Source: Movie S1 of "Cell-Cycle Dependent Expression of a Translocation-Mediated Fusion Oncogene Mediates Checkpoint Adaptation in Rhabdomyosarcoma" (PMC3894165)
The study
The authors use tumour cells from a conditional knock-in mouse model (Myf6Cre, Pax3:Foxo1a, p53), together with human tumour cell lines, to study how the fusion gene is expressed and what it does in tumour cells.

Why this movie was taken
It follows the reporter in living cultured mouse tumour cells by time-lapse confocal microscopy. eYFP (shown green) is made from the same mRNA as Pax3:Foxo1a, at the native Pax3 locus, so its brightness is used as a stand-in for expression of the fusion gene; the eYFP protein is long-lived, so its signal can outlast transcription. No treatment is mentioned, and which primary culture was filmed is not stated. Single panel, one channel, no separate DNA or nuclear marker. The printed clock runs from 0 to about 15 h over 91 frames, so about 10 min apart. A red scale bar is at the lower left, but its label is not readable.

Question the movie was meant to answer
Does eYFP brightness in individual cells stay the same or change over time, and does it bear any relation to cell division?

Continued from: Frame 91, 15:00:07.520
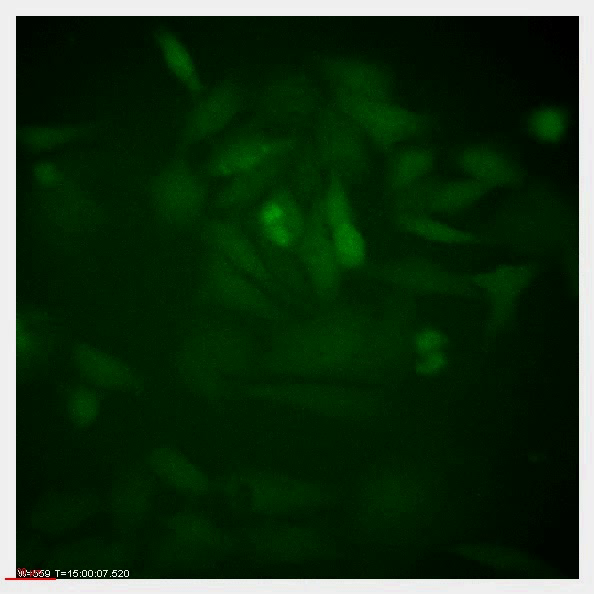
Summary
Each tumour cell makes eYFP and Pax3:Foxo1a from one mRNA at the native Pax3 locus, so its long-lived eYFP integrates hours of past expression. The culture is heterogeneous from 00:00, with strongly labelled cells beside barely labelled ones, and a bright cell persists in the central group at 15:00. Cells repeatedly retract, round, divide and re-spread: divisions are seen by 00:30, 02:20, 02:50, 03:20, 05:00, 06:10, 08:20, 09:30, 10:10, 13:00 and 15:00, in dim as well as brighter cells. eYFP usually brightens within 10–20 minutes of rounding and fades during re-spreading, mostly because cell thickness changes, and daughters generally look similar. One large outer-margin cell, extended and moderately labelled until about 06:10, is a bright sphere by 06:30. It blebs from 07:50, saturates by 08:00, becomes two-lobed at 10:00 and is gone by 10:20. Death after prolonged mitosis is likely, but late division is not excluded. A smaller spiky neighbour probably dies by 09:00.

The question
The movie answers partly. Brightness in individual cells clearly changes, and the sharpest changes accompany mitosis: cells brighten on rounding (01:30, 04:30, 06:30) and dim after division (03:40, 06:00, 12:40). That is a real link between signal and division, but mostly one of shape. On rounding, peak brightness rises two- to more than threefold, while signal summed over the cell rises only about 15–50%. In the clearest dim cells and the large sphere it then changes little while shape is constant; in one flat cell it is about the same after division as before rounding. New eYFP could not mature that fast. Strong signal is not required: dim cells divide at 02:50 and 09:30, while the bright central cell has no confirmed division. A slower brightening from about 12:30 to 14:40 could include new expression, but two cells overlap there. A gradual rise before mitosis remains possible: in later flow cytometry of a cell line from this mouse model, 49% of eYFP-high cells but only 11% of eYFP-low cells were in G2/M (PMC8321661), a measure that cell spreading should not affect, although G2 cells are also larger. Without a volume reference, cell-cycle marker or short-lived reporter, this movie neither shows nor excludes cycle-linked transcription.

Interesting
Mitosis length varies widely. Most cells divide 20–50 minutes after rounding, two take 60–80, and the large, bright outer cell stays unresolved for over three hours. Differences in chromosome number or checkpoint signalling could explain this. I am confident in the spread, but one cell cannot link it to eYFP. Filming H2B-mCherry with fusion-gene knockdown would test it.

Neighbours sometimes act together: two cells divide at 05:00, three outer-margin cells contract around 06:10–06:30, and two divide between 10:00 and 10:10. They may be sisters sharing cycle timing, or chance coincidences; confidence is low. Lineage tracking with a FUCCI cycle reporter, compared with randomised division times, would distinguish these.

The small drifting cell spends most of 07:50–12:00 rounded, briefly spreads, then re-adheres by 12:20 without visible division. This could reflect resistance to detachment-induced death, or mitotic slippage. Survival is clear, but the cause is uncertain. A DNA marker would reveal slippage; low-attachment culture with a caspase reporter would test survival.

